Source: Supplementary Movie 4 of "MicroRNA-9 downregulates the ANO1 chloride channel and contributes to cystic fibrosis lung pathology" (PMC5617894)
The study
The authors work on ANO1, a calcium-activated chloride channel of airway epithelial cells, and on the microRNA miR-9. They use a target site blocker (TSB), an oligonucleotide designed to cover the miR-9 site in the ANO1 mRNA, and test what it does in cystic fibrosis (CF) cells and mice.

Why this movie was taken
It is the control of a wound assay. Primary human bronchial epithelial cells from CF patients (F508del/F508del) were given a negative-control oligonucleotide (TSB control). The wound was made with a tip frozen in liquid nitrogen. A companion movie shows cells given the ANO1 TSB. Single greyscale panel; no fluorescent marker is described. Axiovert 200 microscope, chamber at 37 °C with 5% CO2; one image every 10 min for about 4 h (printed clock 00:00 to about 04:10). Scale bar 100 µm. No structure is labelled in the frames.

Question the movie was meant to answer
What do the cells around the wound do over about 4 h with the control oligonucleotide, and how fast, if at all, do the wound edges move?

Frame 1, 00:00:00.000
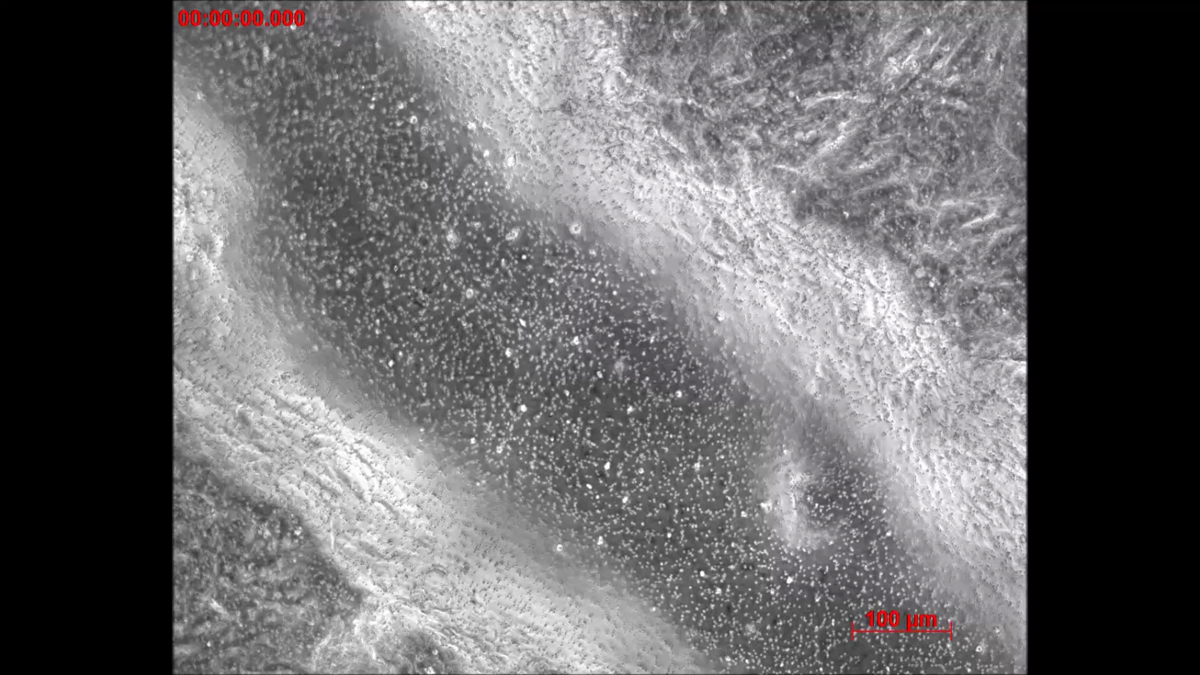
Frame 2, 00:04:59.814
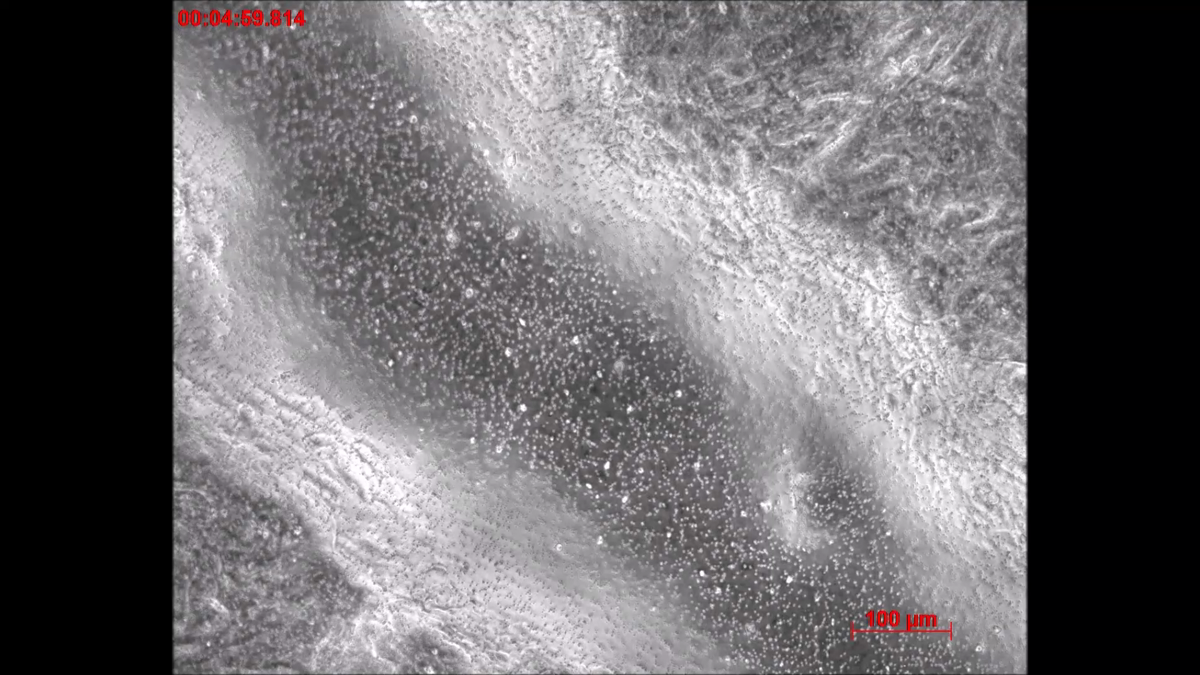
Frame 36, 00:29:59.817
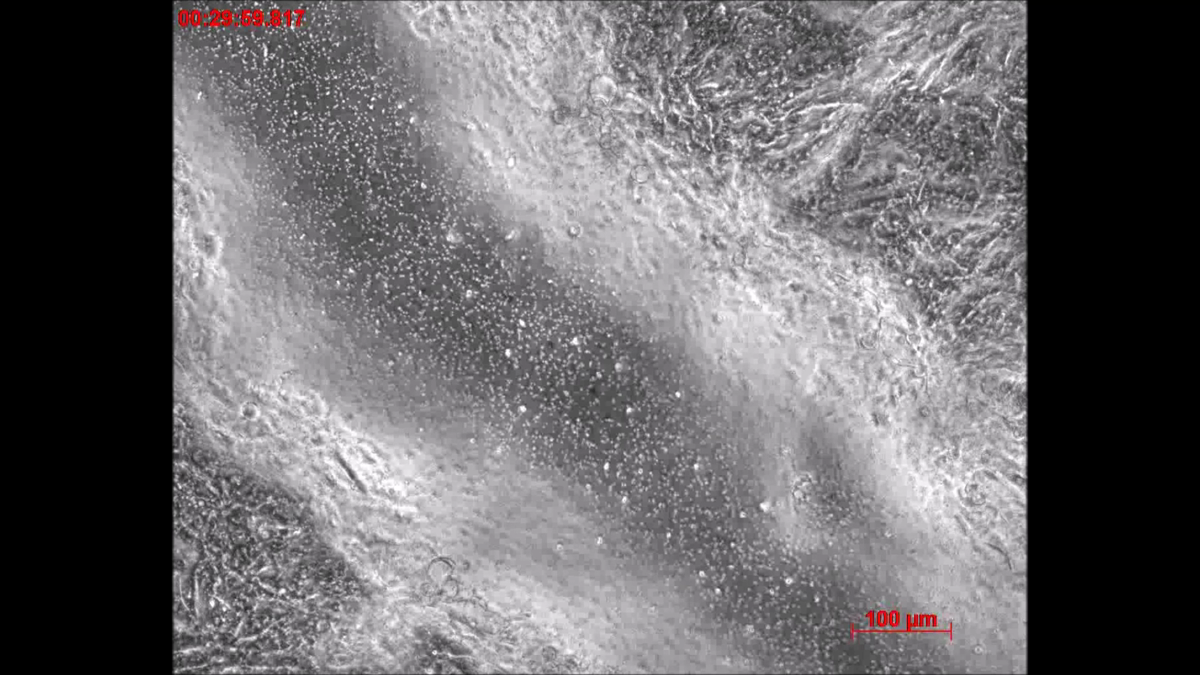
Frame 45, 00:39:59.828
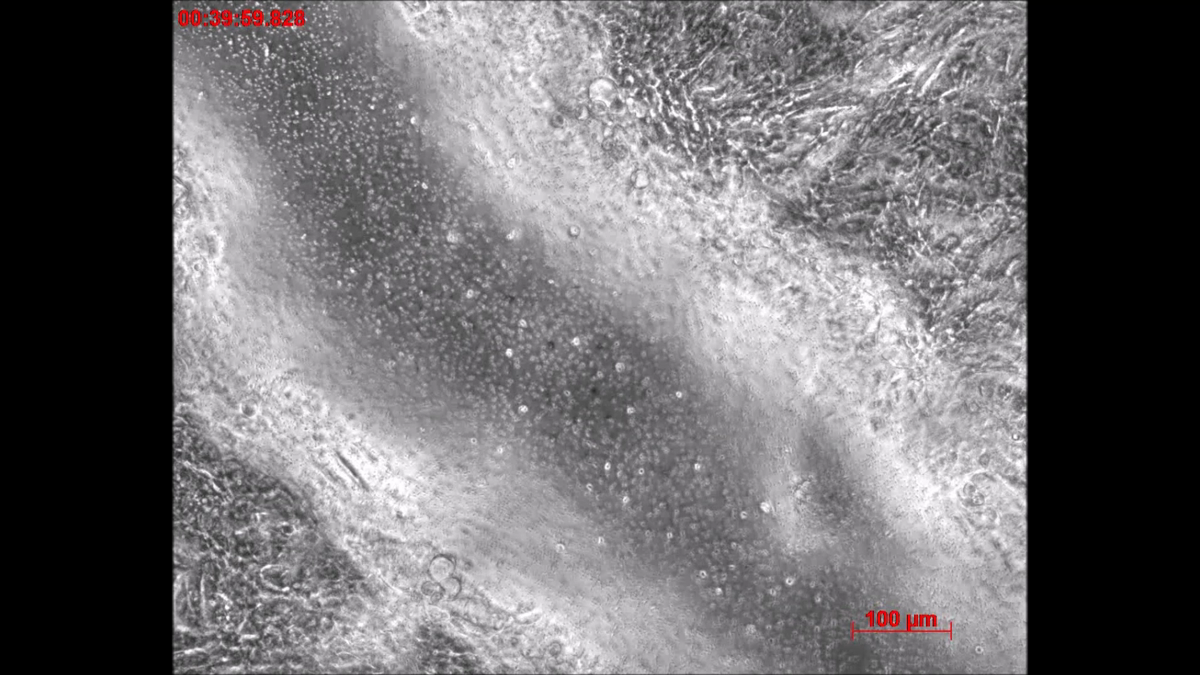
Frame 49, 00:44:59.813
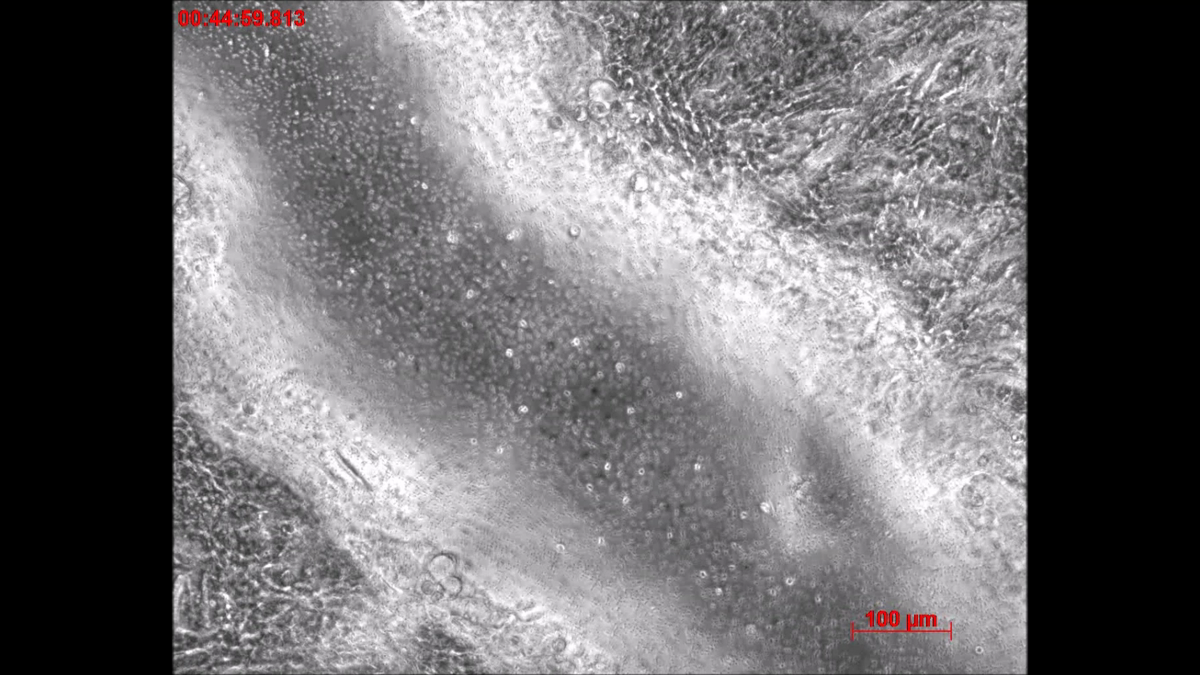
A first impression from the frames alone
Ridged tissue flattens into a cobblestone sheet as it advances, so unfolding may supply part of the movement. Frames: at the start the sheet carries long ridges and a branched fold oblique to the wound. Over about 2–3 h these fade and closely packed small outlines take over, while the tissue moves inward. Inference: the ridges could be slack or buckled epithelium that is pulled flat, or relaxes, once the wound removes lateral confinement. Advance could then be fed by stored area and not only by basal crawling, which would help explain early motion without a lag and without visible lamellipodia. Focus changes and mucus loss are serious alternatives.

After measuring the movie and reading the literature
Airway sheet slides toward wound; unfolding untested
In one of four wounded airway sheets, surface ridges clearly became less distinct while the sheet slid about 50 micrometres toward the wound, but where ridges faded the tissue did not widen more, so the movie does not show that opening ridges feed the movement.

The decisive tests, height maps, an unwounded control and crawling inhibitors, cannot be run on these movies, so whether the ridges physically unfold is untested.

The first reader saw ridges behind the upper margin give way to a cobblestone texture as the tissue advanced, and proposed that unfolding feeds the advance. The ridges are visible and travel with the sheet. Followed with the tissue, line coherence falls from 0.24-0.29 in the first hour to 0.16-0.21 after 2.5 h. That clear, sustained loss occurs in 1 of 4 sheets examined. The lower-left sheet is irregular, one companion sheet is unchanged and the other has little order to lose. Contrast in the upper right first rises as an early haze clears. Focus drifts too, although an abrupt refocus hardly changed coherence (+0.003).

All 4 sheets advance: 53 and 48 px in the control, 76 and 34 px in the ANO1 TSB companion, with about 1 µm per px in the control. In the upper-right sheet near, middle and deep tissue moved 56, 50 and 52 px over four hours. Stretch along the advance was 5.3%, with an interval including zero, worth about 12 and at most 24 of 53 px. Places that lost more ridge order did not expand more (rho = -0.06, about 22 patches). The ridges lie nearer the direction of movement than the wound line, so opening them would chiefly widen the sheet along the wound.

Several measurements go the other way. In the first 30 min, stretch along the advance was 3.7%, enough to match the roughly 8-9 px moved, so the early motion is not block-like. Three of four sheets stretched 5-8.5% overall, while the fourth was compressed by 15% as it advanced. A small widening along the wound, 2.5%, appears during fading and is gone by four hours. The early stretch came without ridge loss, so it argues for local stretching, not specifically for unfolding. Chained tracking also reads about 15% lower than direct matching.

I conclude that the sheets slide inward with modest stretching, and that opening of visible ridges is not shown to supply the movement. A minor contribution stays possible. What drives the slide is untested.

The source paper plots only relative migration rates and outlines in Fig. 5e and is silent on ridges or tissue behind the edge. Whole-sheet displacement is known in keratinocytes (PMC9371707); what is left as new is a strain measurement in one field and its companion.

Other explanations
A. Unfolding of ridges in view is a major source (over half): about 7%. For: early stretch in the first 30 min; 3 of 4 sheets stretch. Against: whole-movie upper limit under half, no fading during that early stretch, no local coupling, ridge axis, 1 of 4 sheets compressed while advancing.

B. Unfolding is a minor part (under about half): about 25%; compatible with the best explanation. For: transient 2.5% widening along the wound, 1.7% across ridges. Against: widening is gone by 4 h; rho = -0.06.

C. Ridge fading is wholly focus: about 30%. For: drift of focus, r = 0.72, focus-dependent network in the companion. Against: +0.003 across the abrupt refocus. Simulated Gaussian blur raised coherence (0.28 to 0.38), but it is a poor model of phase-contrast defocus and does not exclude C.

D. Mucus or liquid-film change: about 35%. For: early haze that clears. Against: the texture moves with the sheet, which attached mucus would also do. Not decidable here.

E. Slack outside the field, or stretching not linked to ridges (cell flattening): not testable; the early stretch would fit the latter.
(C, D concern the fading; A, B, E the advance; they are not exclusive.)

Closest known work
Nearest that I opened: PMC9371707 (passages): quiescent keratinocyte sheets undergo large collective displacements and deformations after serum, driven by monolayer tension. Same: whole-sheet motion. Differs: no wound, no airway cells, no ridges. Left as new here: only a depth-resolved displacement and strain measurement in one wounded CF airway field, plus a companion.
PMC7542457 (passages): differentiated bronchial ALI layers migrate in cooperative packs after compression; same tissue, no wound.
PMC13404738 (passages): epicardial gap closure pushed by growth-driven compressive stress; advance fed from behind, but by proliferation over long times.
PMC2672070 (passages): compression slows bronchial ALI wound healing; no ridge measurements.
Not opened: PMC1459285 (Zhao et al. 2003, 'Direct visualization of a stratified epithelium reveals that wounds heal by unified sliding of cell sheets'), title seen in a check's reference list; probably the closest, but a lead only. PMC13494834, abstract only: confinement pressure governs expansion of released monolayers.

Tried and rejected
First dense template-matching run gave no output. First registration failed at the frame 66-67 jump; its strain sums are not used, and it was redone. An apparent 43% compression of the bright band is rejected: static floor dots show through it. Automatic margin angle was unstable (16-39°), so 45° was taken by eye. Deep-only strain in the upper right (-8.5%) conflicts with the whole-region 5.3% and is treated as noise of the fit, not as support. Wound width from brightness narrowed 264 to 178 px and 280 to 154 px but shifts with refocus and exposure, so it is no migration rate. Gaussian blur was uninformative as a defocus test. My first-draft claims of a block 'at least 250 µm' deep and of companion coherence 'about 0.2 throughout' were too wide and are withdrawn.

